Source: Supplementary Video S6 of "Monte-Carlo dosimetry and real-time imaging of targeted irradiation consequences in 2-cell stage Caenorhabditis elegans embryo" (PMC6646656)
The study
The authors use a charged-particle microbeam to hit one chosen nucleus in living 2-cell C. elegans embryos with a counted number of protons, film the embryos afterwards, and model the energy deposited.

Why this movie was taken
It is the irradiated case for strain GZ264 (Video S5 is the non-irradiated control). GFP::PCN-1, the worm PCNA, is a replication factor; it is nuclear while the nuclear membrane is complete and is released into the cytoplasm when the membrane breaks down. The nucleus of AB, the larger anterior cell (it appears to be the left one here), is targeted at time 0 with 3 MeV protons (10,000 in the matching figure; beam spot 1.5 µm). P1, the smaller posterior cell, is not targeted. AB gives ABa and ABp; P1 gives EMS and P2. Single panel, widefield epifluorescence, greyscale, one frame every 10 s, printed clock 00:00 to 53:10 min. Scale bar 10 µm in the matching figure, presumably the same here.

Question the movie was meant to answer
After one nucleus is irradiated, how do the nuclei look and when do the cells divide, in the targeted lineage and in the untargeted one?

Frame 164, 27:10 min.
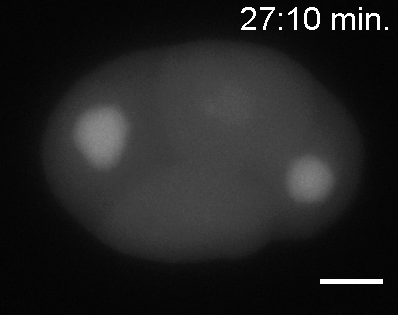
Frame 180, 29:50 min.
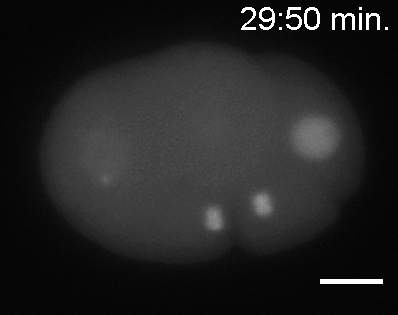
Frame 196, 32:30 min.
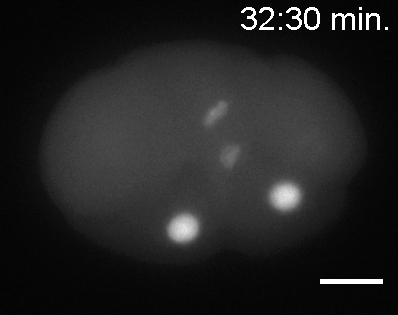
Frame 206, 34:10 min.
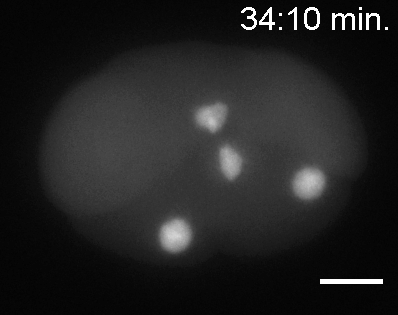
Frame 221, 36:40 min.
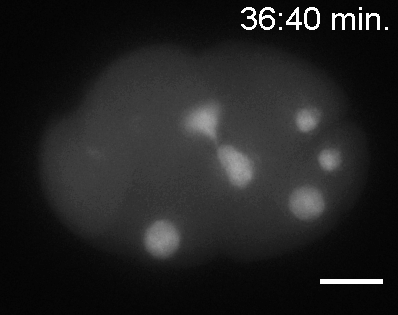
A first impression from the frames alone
A compact PCN-1 spot outlasts ABa's nuclear breakdown and then travels inward. Seen: as ABa drains, a spot about 1 µm wide remains at the tapered end (28:50, 29:50, 30:20). Per the notes it then moves 3-4 µm toward the cell middle before it is lost. No comparable spot is seen when EMS, P2 or ABp drain. Established: PCNA normally comes off chromatin when replication ends. Inference: some chromatin may have kept loaded PCN-1 into mitosis, as expected of unfinished replication or repair, in the nucleus that was held longest. This would link the delay to a physical site. A small sealed pocket of envelope is the alternative.

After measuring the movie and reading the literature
A glowing speck outlasts a damaged nucleus's breakdown
In one proton-irradiated worm embryo, one nucleus (ABa, a daughter of the cell that was hit) lost almost all of its replication-clamp protein as it broke down to divide, but one speck stayed at its pointed end for about two more minutes, fading and moving inward; whether it is damaged chromatin or a late-leaking pocket of nuclear envelope cannot be told.

This rests on one nucleus in one embryo, and no marker of DNA or envelope exists to say what the spot is. Repeat embryos, bleaching and a z-stack cannot be had from this movie.

GFP::PCN-1 is nuclear until the envelope opens, then floods the cytoplasm. In this embryo, whose AB nucleus was hit by protons, ABa is the last of the AB pair to break down. As it drains, a compact spot stays at its pointed lower end.

The observation holds. While the nuclear body falls from 56 to 10 grey levels above cytoplasm, the spot's excess is not lost (11-14, then 16-20). It then fades from 22 to 9 levels between frames 179 and 187, at 1.0-1.5 µm width. Larger fits during the drain are probably body contamination but would also fit a shrinking pocket. The secure movement is 4.2 µm, or 3.5 µm after drift correction, as first noted. Detections at 188-190 are not continuous with it. ABa scores 9.4; the other five nuclei here score 2.6-4.1, and five control nuclei 2.8-3.4.

The cause is open. I put PCN-1 on damaged chromatin at about 45%. The pointed end is where ABa was pulled out beside the AB bridge, the spot moves inward, and in the sister experiment HUS-1 foci outlast the breakdown of both AB daughters. Against it, AB and ABp were damaged too and lack the spot; no focus was found in ABa before drain, unlike HUS-1; and at frame 187 it was still about 4 µm from the middle of the later division.

A pocket of envelope that leaks late is nearly as likely, about 38%. Its expected brightness is of the right order. Against it, ABp has a clearer bleb yet leaves at most a marginal signal.

No causal link to delay is shown. ABa takes roughly 8 min from half-drain to visible daughters, against about 4 in control ABa and 6 in ABp (rough); a tangled nucleus could do this without the spot.

The paper says it saw no GFP::PCN-1 foci, and Figure 5b ends before this event. The images of Figures S1 and S4 could not be displayed. Nearest known are the paper's own HUS-1 foci and replisome parts held on mitotic chromatin when disassembly is blocked. What is left as new is one spot in one nucleus: a small qualification of 'no foci'.

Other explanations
1) Late-opening or leaking envelope pocket at the tapered tip, about 38%. FOR: exactly at the tip of a misshapen nucleus; the paper infers micronuclei; a pocket about 1.2 µm deep at interphase concentration should give roughly 10 levels (54 levels over a nucleus about 8 µm across; my estimate), same order as the 16-22 seen; gradual fading fits a slow leak; the larger early fits would fit a shrinking pocket. AGAINST: about half the brightness needed, before blur; ABp has a clearer bleb and leaves at most a marginal tip signal (4.1). 2) Ordinary prometaphase/spindle-region residue, about 5%: control glow is broad and central. 3) Centrosomal signal, under 5%: one spot only, none in other cells. 4) Aggregate or particle, about 6%. 5) Noise, compression or display artefact, under 1%.

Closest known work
Nearest opened: PMC6646656 (source): HUS-1::GFP foci persist through mitosis after the same irradiation; different clamp, and PCN-1 foci are stated absent. PMC6773462 (TRAIP, C. elegans embryo; passages opened): CMG helicase stays on mitotic chromatin with incomplete replication when disassembly is blocked (rpa-1 or rnr-1 RNAi plus npl-4 or trul-1 loss), but comes off when disassembly is intact, which speaks against simple retention here; no PCN-1 in the passages read. PMC5977546 (passages opened): embryonic GFP::PCN-1 goes diffuse at breakdown; germline FLAG::PCN-1 is diffuse around metaphase chromatin, no puncta. Abstract only: PMC7255847 (GZ264 strain), PMC5058509 (replication-stress delay), PMC7229844 (ATAD5 and retained PCNA), PMC6051344 (micronuclei in mitosis). Left as new: one PCN-1 spot outlasting breakdown in one irradiated-lineage nucleus.

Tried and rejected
Same detector on the other five nuclei here and five control nuclei: no match. Faint central brightening in irradiated AB (frames 18-20; single-frame z up to 6.4) scores only 3.8 as a path and is not claimed. ABp tip (4.1) is marginal and not claimed. No consistent precursor focus in interphase ABa. My first figure of 6-7 µm travel and the end point near the later division centre are withdrawn as secure results, because the path is not continuous after frame 187. Tracking of the fading nuclear body is unreliable after about frame 180. Some HUS-1 ABp detections in a check are one fixed pixel at (198,122) and were ignored. The link to the cell-cycle delay is not testable here.

